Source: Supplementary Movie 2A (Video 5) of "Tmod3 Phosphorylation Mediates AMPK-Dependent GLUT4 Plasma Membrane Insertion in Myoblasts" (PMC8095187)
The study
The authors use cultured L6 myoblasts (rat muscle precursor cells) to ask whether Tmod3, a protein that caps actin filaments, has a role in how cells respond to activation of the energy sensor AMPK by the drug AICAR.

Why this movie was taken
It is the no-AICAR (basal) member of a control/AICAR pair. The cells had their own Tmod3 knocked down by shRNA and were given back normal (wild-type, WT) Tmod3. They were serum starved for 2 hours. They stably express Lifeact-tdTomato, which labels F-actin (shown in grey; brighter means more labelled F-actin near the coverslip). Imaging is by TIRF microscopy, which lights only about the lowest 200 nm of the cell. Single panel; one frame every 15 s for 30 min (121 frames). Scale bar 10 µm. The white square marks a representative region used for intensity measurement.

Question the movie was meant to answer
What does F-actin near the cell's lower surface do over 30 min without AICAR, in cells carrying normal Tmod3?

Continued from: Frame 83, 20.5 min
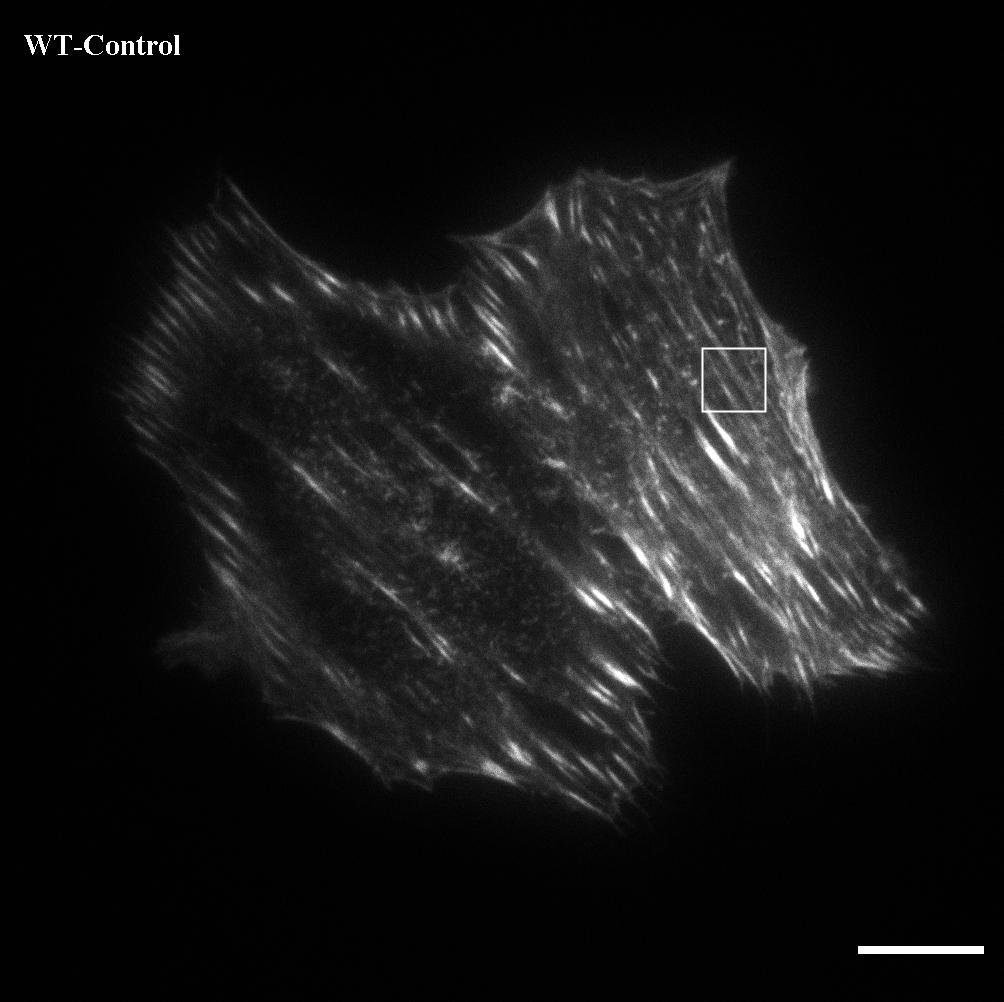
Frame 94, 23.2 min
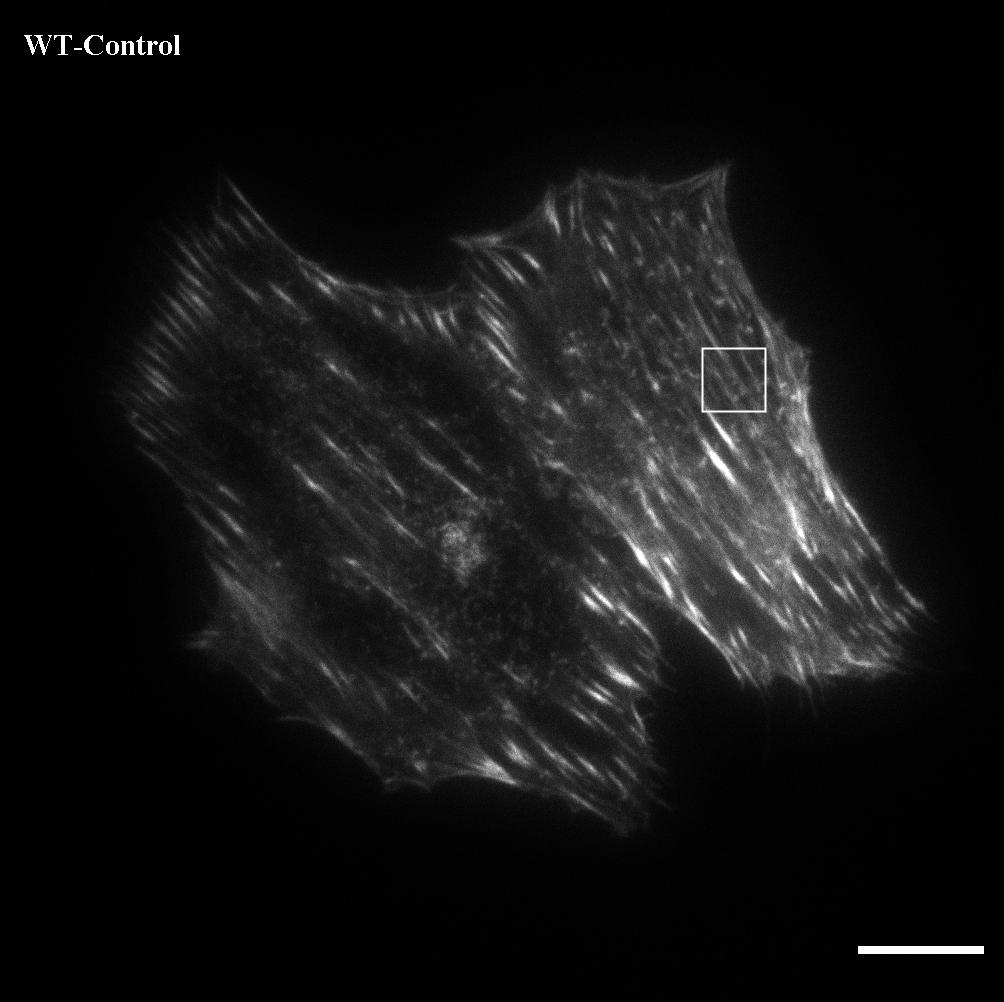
The dimmer cell is building a new basal actin patch at mid-cell. The star-shaped cluster fills out into a fine mesh, growing from about 2-3 µm to roughly 4-5 µm long by 23.2 min. Outward growth favours local nucleation, probably by Arp2/3, over the myosin gathering I also proposed, which should compact the cluster. So far it stays near its origin rather than travelling like the first wave. The mesh in this cell's upper half strengthens until about 21.5 min, then fades, leaving the linear bundles there clearer.

The same cell's lower fringe draws back by about 2 µm, leaving a short pointed remnant, while bundles at its base grow clearly brighter. Contraction probably now outpulls the fringe's young adhesions as the base is reinforced.

In the brighter cell, mid-cell puncta return at about 22.0-22.2 min and thin again by 23.2 min, a weaker repeat of the earlier cycle. The upper lobe's mesh dims, but its marginal bundle persists and a bundle strengthens along the former lower lobe's rim, as that margin holds. Most stress fibres in both cells persist.

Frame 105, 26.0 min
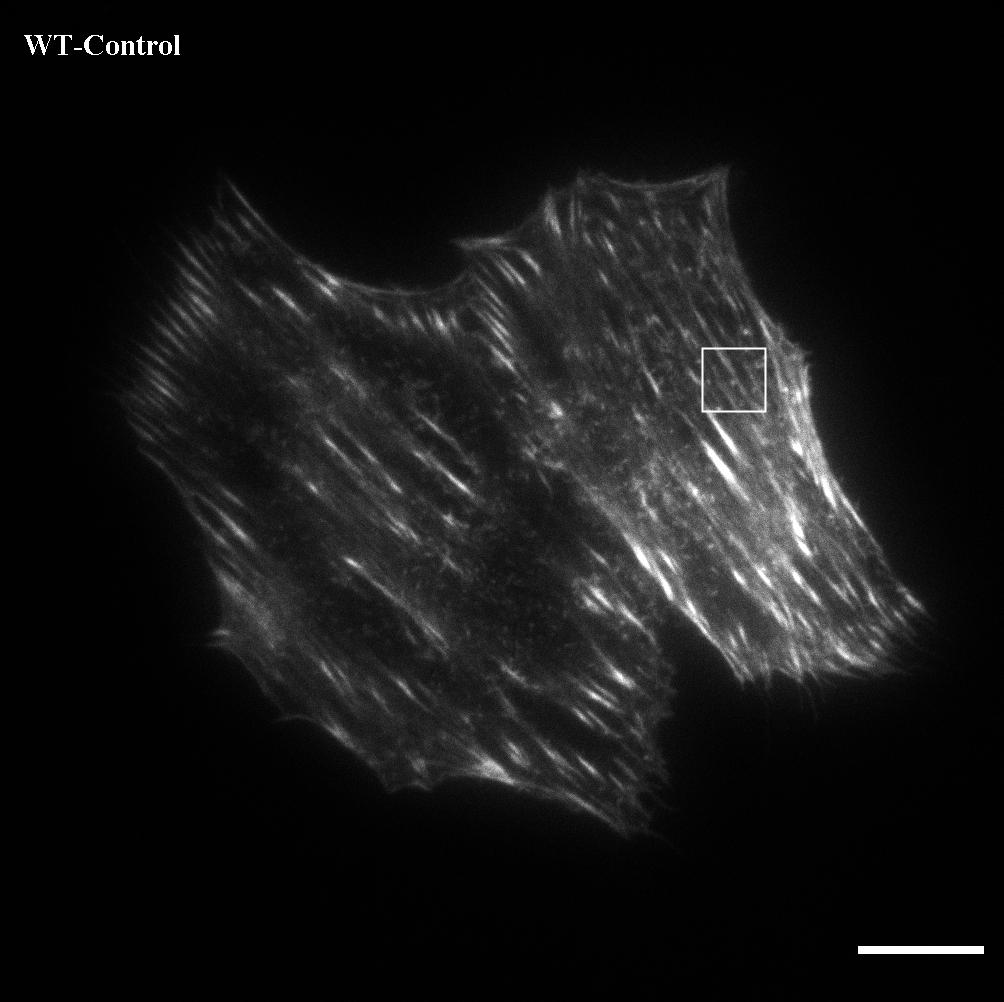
The dimmer cell dismantles its mid-cell actin patch where it formed, completing a cycle of about 6 min. The mesh is dense until 24.0 min, breaks into sparse puncta and short curls by about 24.8 min, and leaves only a few filaments by 26.0 min. Loss faster than build-up, without travel, suggests nucleation stopped and the network was severed and debranched, probably with cofilin's help. Unlike the first wave, this patch never spread, so similar bursts can have different fates.

In the same cell, upper and central linear bundles stand out more strongly by 26.0 min, perhaps using released actin or simply lying closer to the coverslip. Its pointed remnant draws in by another 1-2 µm, while a thin, spiky fringe extends 1-2 µm into the gap beside the neighbour, so retraction and protrusion coexist.

The brighter cell's mid-cell puncta return at about 24.5-25.5 min, then thin. Its upper lobe's marginal bundles brighten, supporting consolidation into tension-bearing actin, and the edge along the former lower lobe holds its place.

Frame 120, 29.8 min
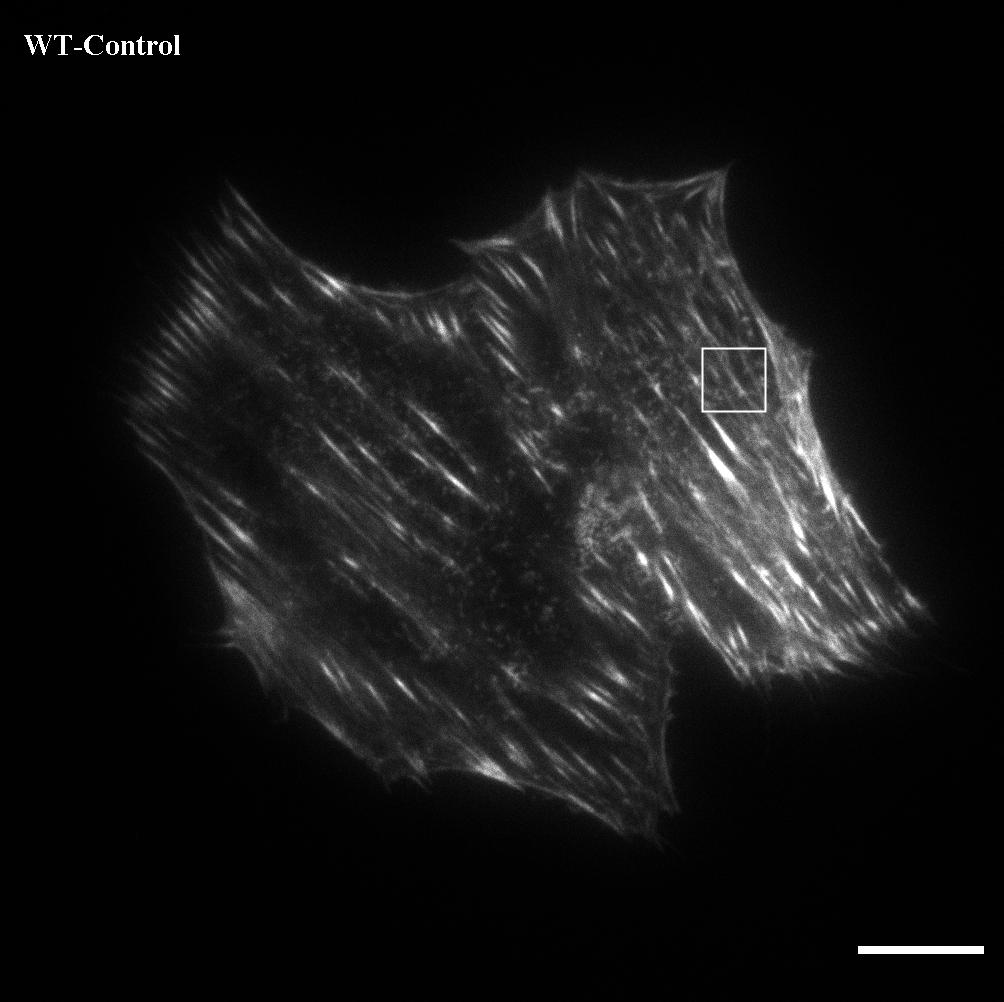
The two cells remodel their shared border with a travelling burst of actin assembly, the clearest since the dimmer cell's first wave. Fine F-actin gathers near the border's lower end by about 27.2 min, then shifts up the contact at roughly 2-3 µm per minute. By 29.8 min it forms a rounded, dense mesh reaching about 3 µm past the old border line toward the dimmer cell. The straight border bundle loses its upper part, and a nearby zone empties of haze. Probably Arp2/3-driven assembly is pushing the brighter cell under its neighbour, but without a membrane marker the mesh could belong to either cell.

The dimmer cell's spiky fringe becomes a smooth, inward-curving edge with a pointed corner by 28.5 min, suggesting that new adhesion lets tension rebuild there. The brighter cell's puncta return around 28.0 min, then partly give way to short rods. Most stress fibres, including those in the measured square, persist: without AICAR, the basal cortex keeps cycling over a largely stable frame.

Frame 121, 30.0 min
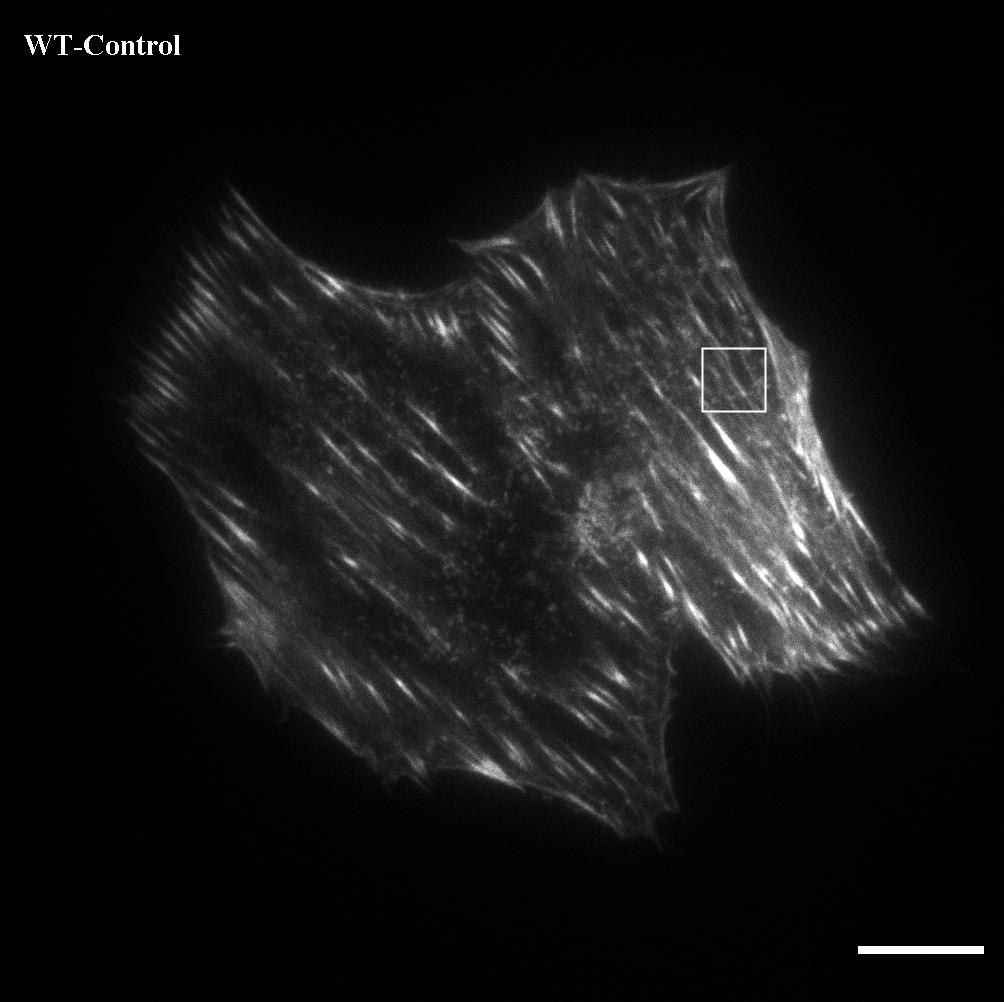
The myoblasts do not visibly change course in these last 15 s. The border mesh keeps its place and rounded outline while its inner curls blur and rearrange. That fits filaments turning over within seconds, but a single frame step cannot show whether the burst is still growing or has begun to decline. The brighter cell's lobe and the stress fibres in both cells stay put.

Over the 30 min, then, cells carrying wild-type Tmod3 show no large steady change in basal F-actin without AICAR: the brighter cell's signal ends where it began, the dimmer cell's ends roughly 9% higher, and the measured square's about 7% lower. Patches and waves disperse within minutes, whereas the brighter cell's edge lobes hold their margins and the dimmer cell's fringe largely draws back. Most long interior bundles last, probably because crosslinking, adhesion and perhaps pointed-end capping stabilise them, yet the bundle ends along the dimmer cell's far edge have crept inward by about 3.5 µm, so anchorage is not fixed everywhere. Any AICAR effect must be read against this fluctuating baseline, which includes shared brightness swings of 10% or more. Tmod3's own contribution needs the paired AICAR movie and cells lacking functional Tmod3.

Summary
Myoblasts hold themselves spread through anchored, tensioned stress fibres, while a finer cortical actin network assembles and disassembles between them. Tmod3 can slow subunit loss by capping pointed ends. Over 30 min without AICAR, most long interior bundles persisted while the finer actin cycled within minutes. In the dimmer cell, a cloud of F-actin arose by about 2.5-3.8 min, spread to the edge, turned along it at roughly 1 µm per minute and divided near 11.5 min. One arm faded inland by 14 min; at the edge, a protrusion grew to 6-7 µm by about 19.5 min, then largely retracted. A mid-cell patch formed from about 19.5 min and dispersed by 26.0 min. This cell's far edge crept inward by about 3.5 µm. In the brighter cell, mid-cell puncta became dense at 16.8-17.2 min, thinned by 20.5 min and returned more weakly later. Two edge lobes, begun near 9 and 11 min, lost their mesh but kept their ground and gained edge bundles, while the cell's pointed corners drew in. From about 27.2 min, a burst travelled along the cell-cell border. Branched Arp2/3 assembly probably drove these events, but no marker shows it.

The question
The movie answers the question partly. Without AICAR, basal F-actin in these two cells shows no large steady gain or loss, but it is not static: patches, puncta and protrusions come and go over a mostly stable bundle framework. Comparing 0.0, 9.5, 17.2, 23.2 and 30.0 min shows this best. Mean signal ends unchanged in the brighter cell and roughly 9% higher in the dimmer one. Inside the measured square, puncta largely give way to thin bundles by 3.8 min, bundles remain at 30.0 min, and mean signal ends about 7% lower. Most of the square's larger swings, such as the dip at 11-13.5 min, are shared by both cells, so they probably reflect illumination or focus rather than local actin. Two cells cannot establish typical behaviour, and without the AICAR partner or cells lacking functional Tmod3, Tmod3's role is not tested.

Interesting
1. Actin bursts have different fates: the first cloud travels to the edge and along it (3.8-13.5 min), while the later mid-cell patch grows and dies in place (19.5-26.0 min). The cortex may be locally excitable. I am fairly confident of the dynamics, less of the mechanism. Imaging Arp2/3 with a membrane marker, then adding CK-666, would separate assembly from changing contact with the coverslip.

2. Protrusions differ in what they keep: the brighter cell's two lobes hold up to about 1-3 µm and gain edge bundles, while the dimmer cell's longer fringe loses most of its 6-7 µm after 19.5 min. New adhesions may decide which gains last. The fates are clear; the cause is a guess. Paxillin imaging, with and without myosin II inhibition, would test it.

3. Dense mesh travels up the cell-cell border and bulges past it (27.2-30.0 min). It could be one myoblast pushing under the other, or contact remodelling, perhaps relevant to later fusion. I am confident of the movement, but not of which cell owns the mesh. Mixing cells carrying differently coloured Lifeact, plus a cadherin marker, would resolve this.

